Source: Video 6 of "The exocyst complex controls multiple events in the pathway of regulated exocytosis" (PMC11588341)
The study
The larval salivary gland makes mucin ("glue") proteins, packs them in secretory granules and later releases them into the gland lumen. The authors lower or raise levels of subunits of the exocyst, an eight-protein vesicle-tethering complex, and image granules and tagged proteins to ask what the complex does in this pathway.

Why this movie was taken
It is live imaging of a dissected, unfixed gland kept in culture medium, expressing the mucin Sgs3-dsRed (granule content) and GFP-Sec15 (a tagged exocyst subunit, driven in the gland by fkh-Gal4). No RNAi is listed. Three panels show the same field: left, merge (Sgs3-dsRed red, GFP-Sec15 cyan); middle, Sgs3-dsRed alone in grey; right, GFP-Sec15 alone in grey. The white circle marks the region to follow. Each frame is a maximum projection of three confocal slices (1.6 µm in total), not deconvolved. Methods give 0.78 s per frame. A clock is printed; the first and last frames supplied both read 00:00, so the file may loop. Larval age is not stated. Scale bar 5 µm.

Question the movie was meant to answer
What do the granules in the circled region do over time, and where is GFP-Sec15 relative to them?

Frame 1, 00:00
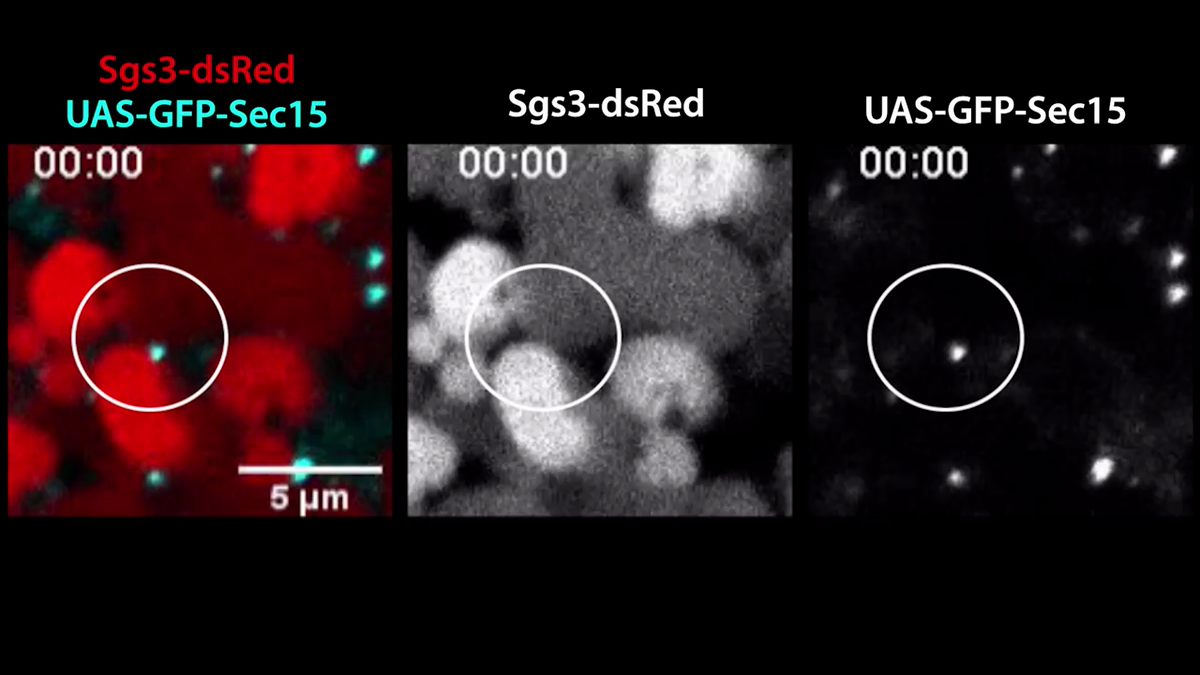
The secretory cells of this larval gland make mucins such as Sgs3, package them at the trans-Golgi, and store them in granules. Work on this gland shows that new granules grow by fusing with one another, to final sizes reported between about 3 and 8 µm (PMC10099382, PMC7847263). A hormone (ecdysone) signal later triggers their fusion with the apical membrane. In other cells, Sec15 links the exocyst to Rab GTPases such as Rab11 (PMC8214760), so the complex can hold two membranes close before SNAREs fuse them. The movie asks whether Sec15 sits where granules meet and what those granules then do.

The cell already holds a mixed population: small bodies of about 1–1.5 µm, rounded granules of 3 µm or more, an elongated Sgs3-rich granule of about 4.6 by 2.5 µm, and a dim, irregular body at least 8 µm across. That large body is probably a granule built by many earlier fusions, though a pocket of lumen would also look uniform and dim. GFP-Sec15 is concentrated in a few puncta rather than coating whole granules. In the circle, one punctum lies at the edge of the elongated granule, facing the dim body. Intermediate Sgs3 signal also lies between the upper bright granule and that body, possibly an early content connection, though overlap in the projection could produce it. One frame cannot separate tethering or fusion from chance contact.

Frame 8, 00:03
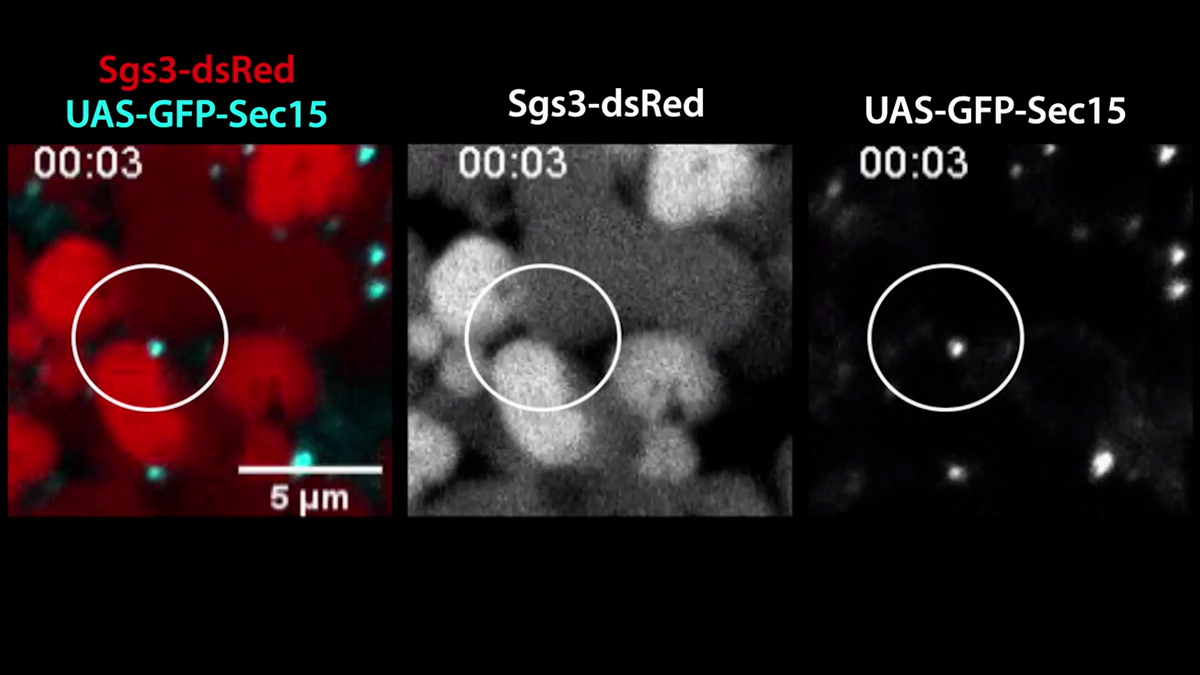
The granules stay in contact without merging over these three seconds, and Sec15 holds its place between them. The GFP-Sec15 punctum remains at the end of the elongated, cargo-rich granule facing the dim body. It shifts by only about 0.1 µm, and puncta elsewhere drift the same way by as much or more, so it is not moving along or across the contact. A freely diffusing complex would leave such a spot far sooner, so this Sec15 is probably part of a membrane-bound assembly. That would suit a tether, although a punctum on a small vesicle wedged between granules would look the same.

Both bright granules keep their outlines, and a dark, Sgs3-free cleft about 0.7–0.9 µm wide still lies beside the contact. Sgs3-dsRed dims by about a tenth in bright and dim granules alike, so this is bleaching rather than release. The intermediate Sgs3 signal beside the upper granule neither spreads nor brightens the dim body. This weakens the idea of a wide, open content connection there, but it does not exclude a narrow pore, because condensed mucin may mix slowly. Overlap in depth remains equally possible.

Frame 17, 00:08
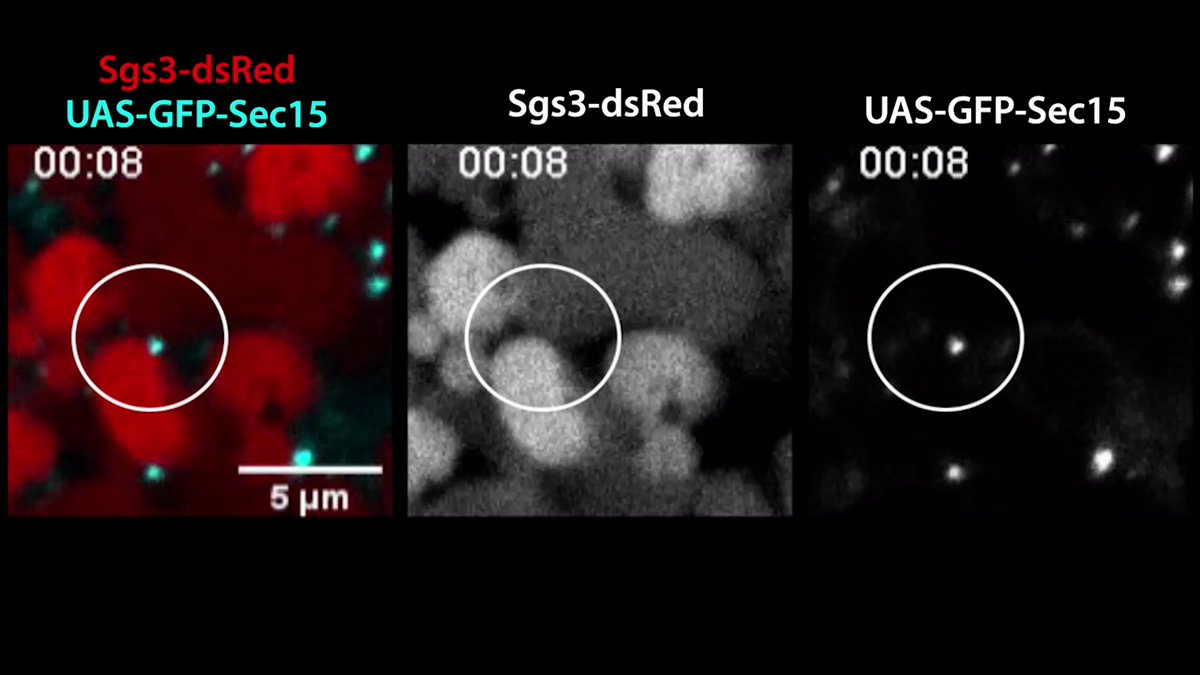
The granules remain docked but unfused for another five seconds, and the Sec15 assembly stays at their junction. The GFP-Sec15 punctum keeps its place at the tip of the elongated, cargo-rich granule, moving only about 0.1 µm along with the slow drift of its neighbours. Eight seconds of residence strengthens the case that it is anchored to membrane, either as a tether or on a small wedged vesicle.

The docking geometry does not change: the Sgs3-free cleft beside the contact keeps its width of about 0.7–0.9 µm, so the granule tip is not being drawn measurably closer. Sgs3-dsRed stays sharply stepped across this contact, so no detectable mucin has crossed it.

The intermediate Sgs3 signal beside the upper granule also persists without spreading, which fits overlap in depth somewhat better than active mixing. If Sec15 is tethering here, fusion is probably limited by a later step, such as SNARE assembly or pore opening.

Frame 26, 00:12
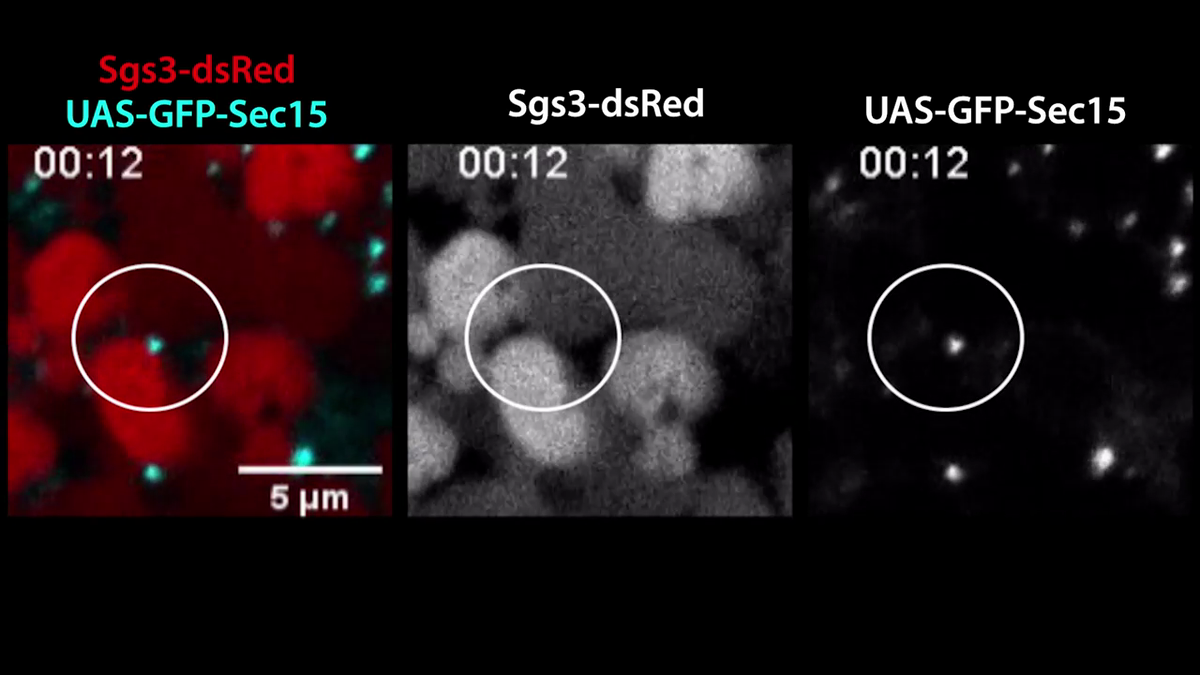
The granules stay docked and unfused for another four seconds, with the Sec15 assembly still at their junction. The GFP-Sec15 punctum remains at the tip of the elongated granule facing the dim body, dimming by less than a tenth, no faster than puncta beside other granules. Sgs3-dsRed still drops sharply across that contact, and the cleft beside it is no narrower.

The other Sec15 puncta, including one near the opposite end of the same granule, hold their places almost as well, and so do the granules. Long residence therefore fits membrane anchoring but does not single out this punctum as an active tether, since a small vesicle trapped among crowded granules would also stay put. The intermediate Sgs3 zone beside the upper granule is likewise unchanged apart from bleaching. If Sec15 is tethering here, the contact is probably still waiting for a later step, such as SNARE pairing or pore opening.

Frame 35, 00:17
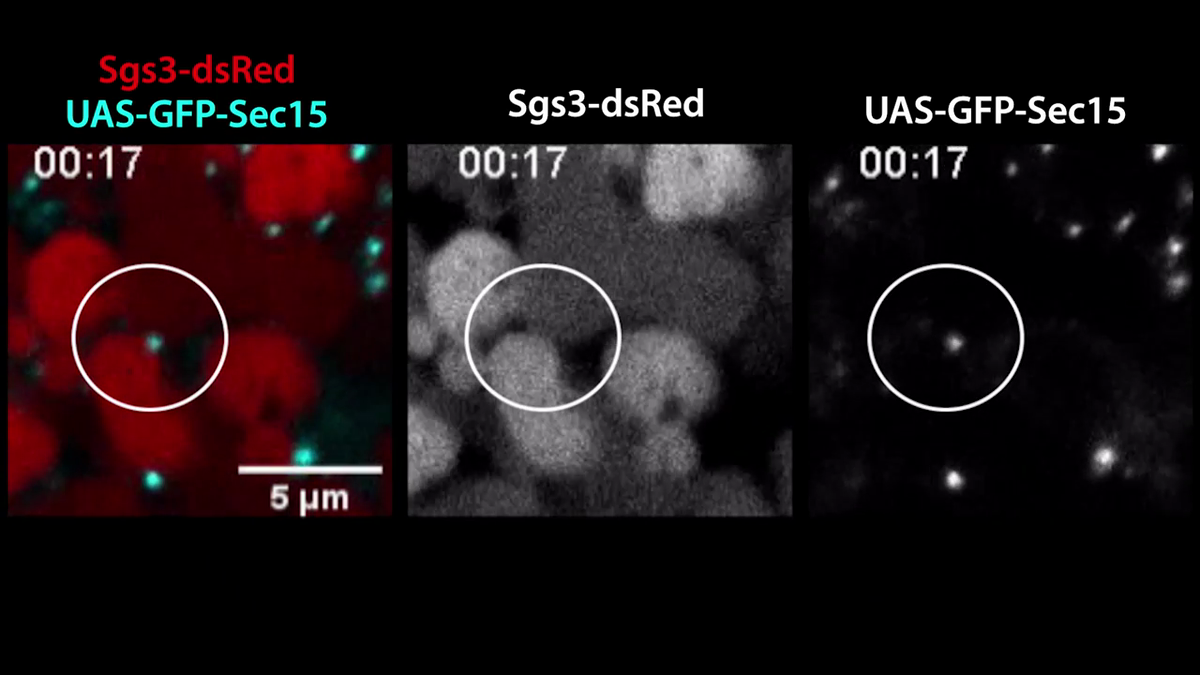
The elongated granule has probably just begun to fuse with the dim body, after about 16 seconds of stable contact. Its Sgs3-dsRed stayed high through 00:16, then fell by about a quarter from end to end at 00:17, while bright neighbours lost only a few percent. Bleaching or a field-wide focus shift would not single out one granule. The likely cause is a pore opening at the junction, with concentrated mucin starting to mix with dilute contents.

The large body gains only a few percent. The elongated granule, meanwhile, lengthens from about 4.6 to 5.0 µm at the same moment, its tip pushing toward the large body and its far end outward. Dilute contents may therefore be entering it as mucin begins to leave, although a pore opening part-way through the three-slice scan could also unbalance loss and gain. A tilt or focus change of this one granule remains possible until the two outlines merge.

GFP-Sec15 still sits at the contact but is about 15% fainter than a second earlier, its largest step so far. It was in place before the content changed and may begin to leave as the pore opens. That order is expected of a tether acting upstream of SNARE-driven fusion, though timing alone does not prove that it caused fusion.

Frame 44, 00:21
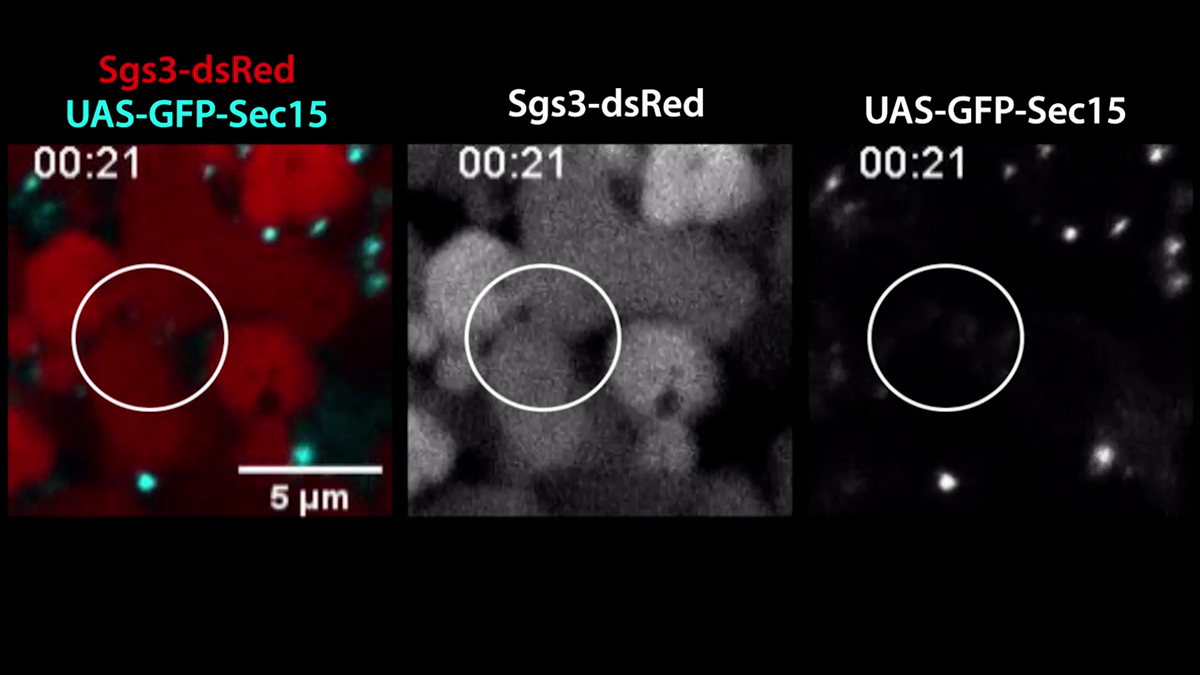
The elongated granule and the large dim body complete their fusion, and the Sec15 assembly spreads and fades as they join. By 00:18 Sgs3-dsRed has fallen to about half its 00:16 level throughout the elongated granule and risen by nearly 40% across the large body, so the two nearly match while neighbouring granules stay bright. Loss on one side with gain on the other indicates mucin mixing through an open pore, and argues against tilt or bleaching. The rise extends evenly across the large body, so it is a closed compartment rather than open lumen.

Fusion also reshapes the granules. The elongated lobe swells from about 2.5 to 3.0 µm in width, its far end and the punctum there move outward by about 0.3 µm, and the granule to its right shifts toward the large body by about 0.2 µm. Dilute contents have probably flowed into the small lobe as mucin flowed out. The bright-dim step is gone, leaving a darker seam and a notch of cytoplasm, so the fused granule has not rounded up.

The GFP-Sec15 punctum becomes a faint patch centred on the seam, with roughly half its total signal still present at 00:18. At 00:19–00:23 the patch is a ring about 0.6 µm across, and it keeps fading. Sec15 has probably spread around the widening neck before dispersing. In yeast, the exocyst likewise stays through tethering and dissociates around the moment of fusion (PMC9671497).

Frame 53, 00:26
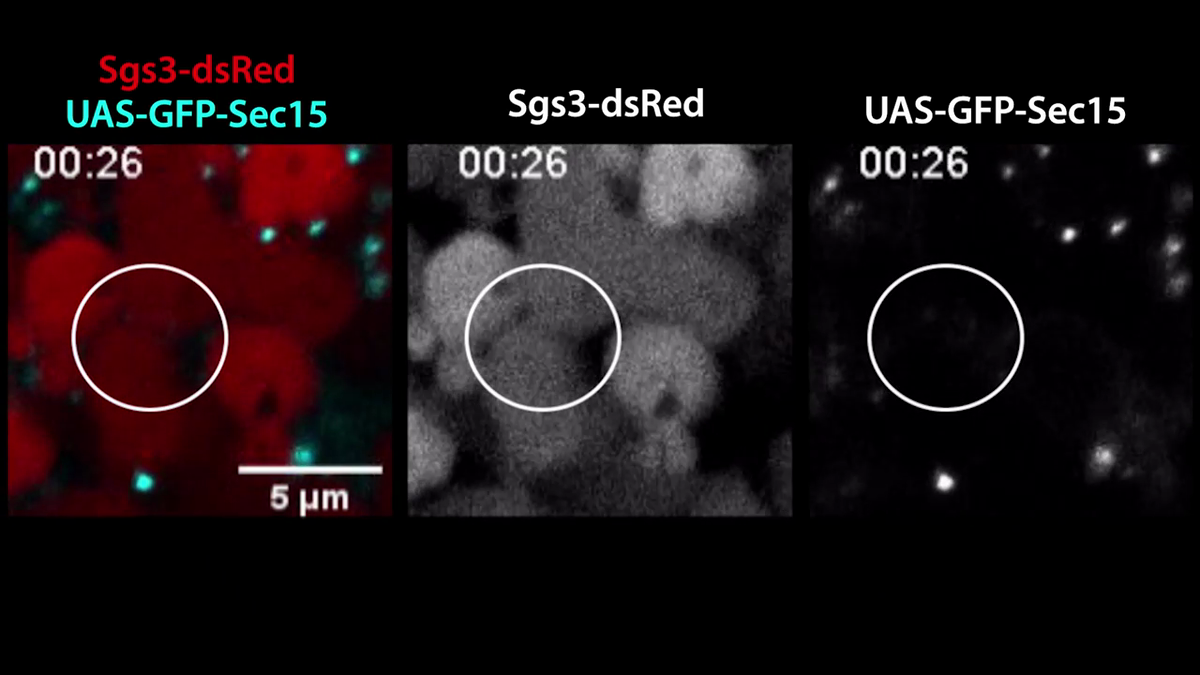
The fused granule has mixed its mucin but is slow to change shape. Sgs3-dsRed stays nearly matched across the former elongated granule and the large body, with no return of the bright-dim step. This sustained equality supports full fusion over a transient pore that resealed soon after opening, although resealing after mixing would leave the same match.

The darker seam between the lobes becomes shallower, and the cytoplasmic notch beside it shrinks by roughly 15%, probably as the membranes around the neck draw back. The compartment still keeps two lobes. Content mixed within one or two seconds, whereas rounding is incomplete some eight seconds later. Dense mucin and crowding by neighbouring granules may resist the membrane tension that would widen the neck.

GFP-Sec15 does not reassemble into a punctum. A very faint ring remains at the seam and widens to about 0.8–0.9 µm by 00:24–00:26, as expected if leftover Sec15 rides on the rim of an opening neck. Puncta to the right of the fused body also fade, probably partly by bleaching, but over tens of seconds. The abrupt loss at the junction was therefore local spreading and dispersal. A concentrated Sec15 cluster seems unnecessary once contents have mixed.

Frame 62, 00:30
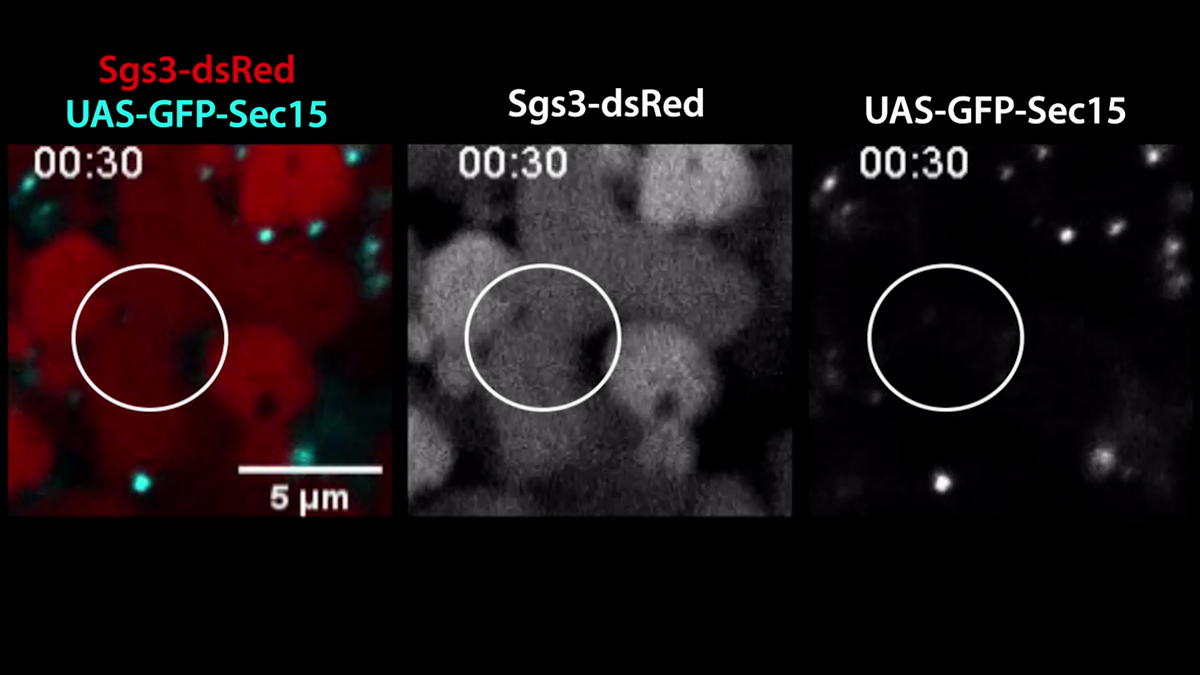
The fused granule's neck keeps opening slowly after its contents have mixed. The darker seam between the two lobes is now shallow, about 15% below the lobes compared with nearly 30% at 00:18, and Sgs3-dsRed is nearly continuous across the former junction. The faint GFP-Sec15 ring centred on that seam widens further, to about 1.0–1.2 µm across at 00:27–00:29, while fading close to background. Widening of the ring while the seam fills suggests that the neck is enlarging, probably driven by membrane tension against dense mucin and crowding, with a little residual Sec15 around it.

The outline changes less than the neck. The cytoplasmic notch beside the neighbouring granule keeps nearly the same area, and the small Sgs3-free gap persists as a faint dot, perhaps a trapped pocket of cytoplasm, so the remodelling is incomplete.

Neck widening proceeds without a bright Sec15 cluster, which fits a main role before fusion rather than in later reshaping. The cargo-rich granule pressed against the upper left of the fused body keeps its higher Sgs3 signal, so close contact alone does not lead to fusion on this timescale.

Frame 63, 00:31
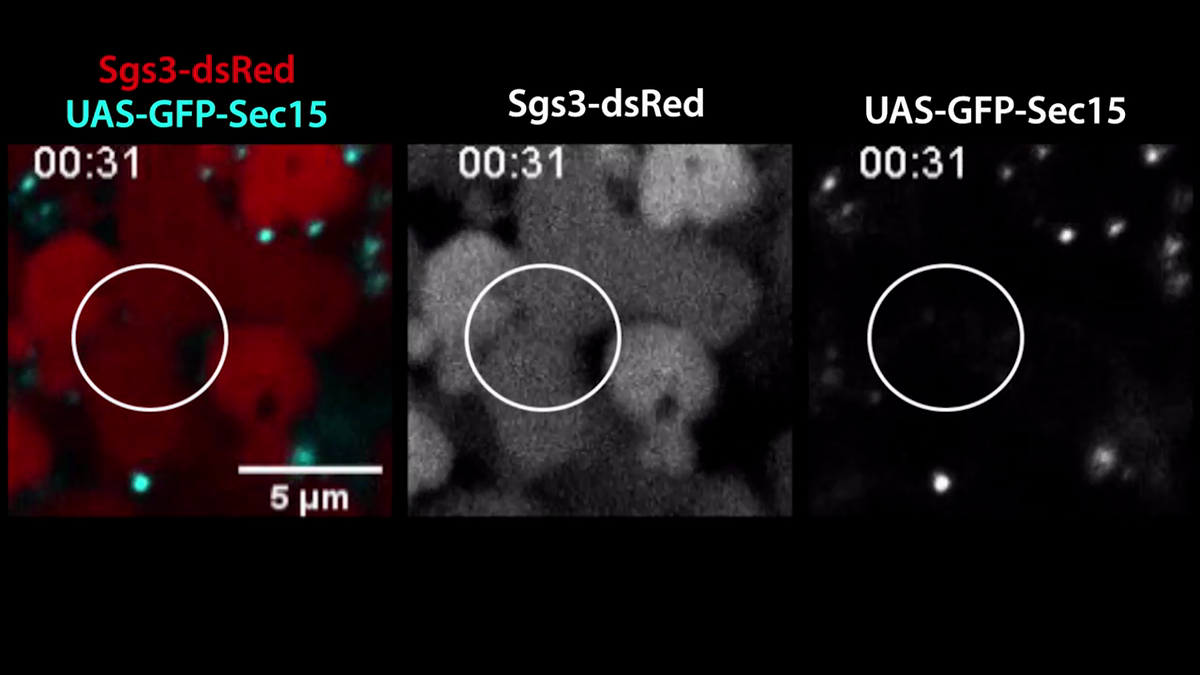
The fused granule does not visibly change over this last second. Its Sgs3-dsRed stays nearly even across the former junction, with only a shallow seam, and the slit of cytoplasm beside the neighbouring granule keeps its shape. Mixed contents have now persisted for about 13 seconds with no sign of the two granules separating, so full fusion remains the best reading, with any further rounding too slow to detect in one step.

A very faint GFP-Sec15 spot lies at the small Sgs3-free gap. A spot of similar strength lay in the cleft beside the elongated granule before fusion and moved with the gap, so it is not a remnant of the junction punctum. It is probably a minor separate cluster, or soluble GFP-Sec15 in a pocket of cytoplasm. The bright cluster that marked the contact has not re-formed, while puncta beside other granules persist. The cargo-rich neighbour at the upper left also keeps its higher Sgs3 signal, so it is still a separate compartment.

